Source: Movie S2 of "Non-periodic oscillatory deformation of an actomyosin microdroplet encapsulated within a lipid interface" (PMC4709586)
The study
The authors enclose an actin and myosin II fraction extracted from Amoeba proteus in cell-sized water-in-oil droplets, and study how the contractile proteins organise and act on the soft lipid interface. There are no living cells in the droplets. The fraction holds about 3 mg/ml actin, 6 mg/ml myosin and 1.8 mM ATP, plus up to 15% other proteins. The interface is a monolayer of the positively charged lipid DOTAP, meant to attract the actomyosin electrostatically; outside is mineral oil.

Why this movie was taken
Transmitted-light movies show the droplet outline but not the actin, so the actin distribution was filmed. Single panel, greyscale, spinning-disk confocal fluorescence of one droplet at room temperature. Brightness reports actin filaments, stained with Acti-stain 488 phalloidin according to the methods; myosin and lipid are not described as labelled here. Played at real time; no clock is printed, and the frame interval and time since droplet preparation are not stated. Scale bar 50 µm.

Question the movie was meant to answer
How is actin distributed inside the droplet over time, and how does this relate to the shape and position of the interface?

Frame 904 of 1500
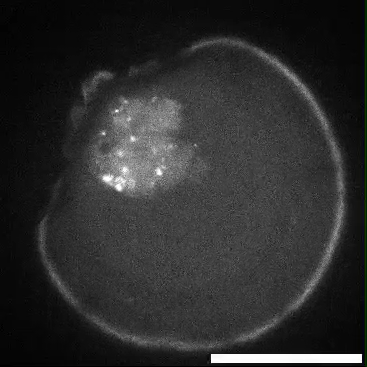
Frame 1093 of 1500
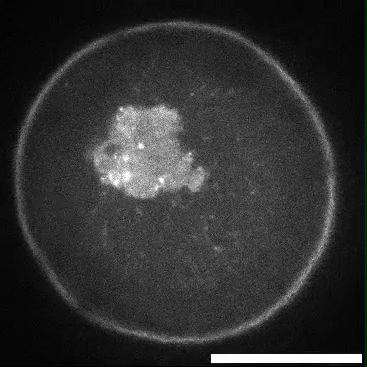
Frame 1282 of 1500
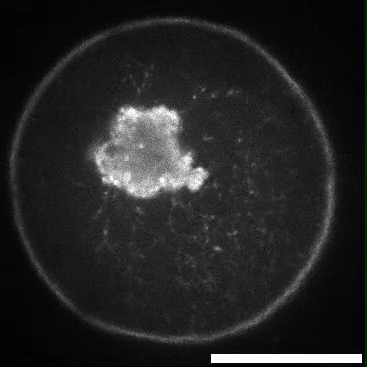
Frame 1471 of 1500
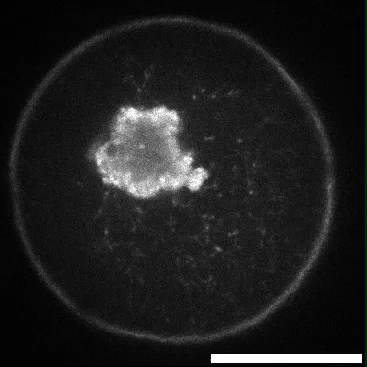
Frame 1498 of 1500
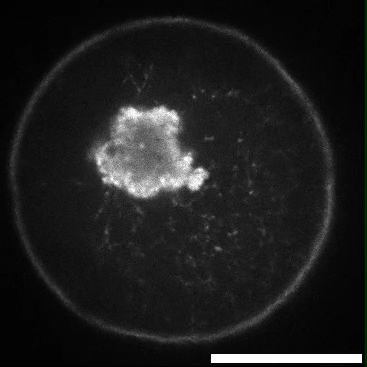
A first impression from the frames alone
A stationary actin body acquires a bright shell. The lobes keep their places while the edge rises from about core level to clearly brighter, and also gains on the cortex and the diffuse interior. Image rescaling cannot change these ratios. Most of the gain continues after the droplet section has stopped growing (about 1155), which weakens a pure focus-drift explanation. Inference: filaments or free phalloidin bind first at the surface of a dense gel. Dye penetrating from outside would give the same picture without any actin moving, a possibility the notes did not raise.

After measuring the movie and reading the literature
A settled actin clump brightens at its edge
In one droplet that had stopped pulsing, the outer 5-7 micrometres of the settled actin clump became about 1.6 times as bright as its middle over roughly 40 seconds, while its outline hardly moved; whether actin or only dye moved in is not known.

What cannot be tested comes first. This is 1 droplet, one dye, one plane. There is no directly labelled actin, no myosin or ATP signal and no z-stack, and the only other movie has no actin channel. Whether actin or dye moved is therefore open.

What is seen is firm. When the droplet has become round again, the edge of the settled actin body is dimmer than its middle (rim/core 0.84 at frame 1027). By frame 1489 it is 1.65 times as bright, and it has gained on the diffuse interior and on the cortex too. Divided into 2 µm blocks, 79 of 80 rim blocks gain on the core by frame 1180 and 80 of 80 after it; the core control splits 17 of 38 and 16 of 38.

The movie is autoscaled. A gain estimated from noise changes threefold while diffuse/gain stays within 45.8-36.5, so much of the apparent dimming is display. Corrected, the rim rises about 2.4-2.9 times and the core 1.2-1.4 times. Bleaching of the core is then unlikely to be the cause.

Focus matters more. The section shifts until about frame 1150, and the onsets of shell (1037) and speckles (1055) fall inside that shift. About 43% of the rim/core gain cannot be separated from it. Afterwards outline, texture, centre and edge width are steady while the ratio still rises from 1.25 to 1.65. Yet speckles sharpen and 12 of 60 lose brightness, so slow drift remains possible.

The brightness builds inside the outline, deepest effect at 5-7 µm, slightly later inward. The edge even retreats by 0.7 µm. 'Binding first at the surface' is thus too simple. I favour late capture of leftover labelled actin in the outer gel, at about 42%. Three results speak against it: no depletion zone outside the edge, a cortex only about 8% above its earlier level after correction, and diffuse loss that bleaching could explain. Dye redistribution fits the deep reach, but 10 nM dye should be almost all bound.

The paper's stills end before the shell, and its 'cortical shell' seems to mean the interface. Fig. S2 plots a bright-edged aggregate at 10 mg/ml myosin without comment; Fig. S1, without myosin, has no aggregate. That figure is the nearest known result. What remains new is the growth over time, in one droplet.

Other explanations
1. Dye redistribution into or within a standing gel, about 25%. For: deep reach, slight inward delay (rim/core half-times 1168 at the edge, 1214 at 6.5 µm), no edge advance. Against: 10 nM dye against about 70 µM actin leaves little free dye; the body was already evenly labelled; slow phalloidin release is recalled, not read. Phalloidin density can be uneven on filaments (PMC12305204).
2. Focus or 3D shape change, about 22%. For: the section moves until about 1150, covering about 43% of the rim/core gain; onset lies in that interval; mean speckle profile sharpens throughout; 12 of 60 speckles chosen at 1180 are dimmer by 1465; radius is insensitive to depth near the equator. Against: after 1174 texture, centre, edge width and outline are steady, yet 80 of 80 rim blocks still gain.
3. Core bleaching with fresh label at the rim, about 6%. The paper names photobleaching as a limit. Against: 38 of 38 core blocks rise after gain correction. This depends on the noise-based gain.
4. Local change in fluorescence yield, about 3%; no test possible.
5. Rim compaction: edge retreat of 0.7 µm on a body about 16 µm in radius would give roughly 10%, far short of 2.4x (inference). About 1%.
6. Rescaling or saturation as sole cause: about 1%.

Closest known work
Nearest: PMC4709586 (source, opened), Fig. S2 at 10 mg/ml myosin. Same: bright edge, dimmer middle, speckles around. Differs: a still, another myosin concentration, undiscussed. Left as new: the time course, from edge dimmer than core to 1.65x, inside an outline that hardly moves.
PMC7173961 (passages opened): Xenopus extract droplets; dense aggregate seen as an exclusion zone within high actin density. Differs: aggregate of extract particulates, steady flow and turnover.
PMC7295813 (passages opened): Xenopus droplets; actomyosin waves around an organelle cluster; phalloidin prevents lasting waves.
PMC3388086 (passages opened): newly formed filaments in a contracted region contract to a second, less dense spot. Late condensation, but not in the edge of the first body.
PMC12305204 (passages opened): phalloidin density need not report actin density.
No match found in 8 searches.

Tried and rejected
Rescaling and saturation. Core bleaching as main cause. Outward accretion: the edge does not advance; the half-height area rise 7178 -> 7665 px follows the falling threshold. Square-root-of-time uptake fits worse (residual 0.025) than a saturating exponential (0.006, tau 197 frames). My own earlier statement that the gain is weakest at the side facing the interface was too narrow: lowest relative gain is at 120 degrees, with 120-240 all low. A depletion zone predicted by diffusive capture was looked for and not found. Movie S1 as repeat: no actin channel.

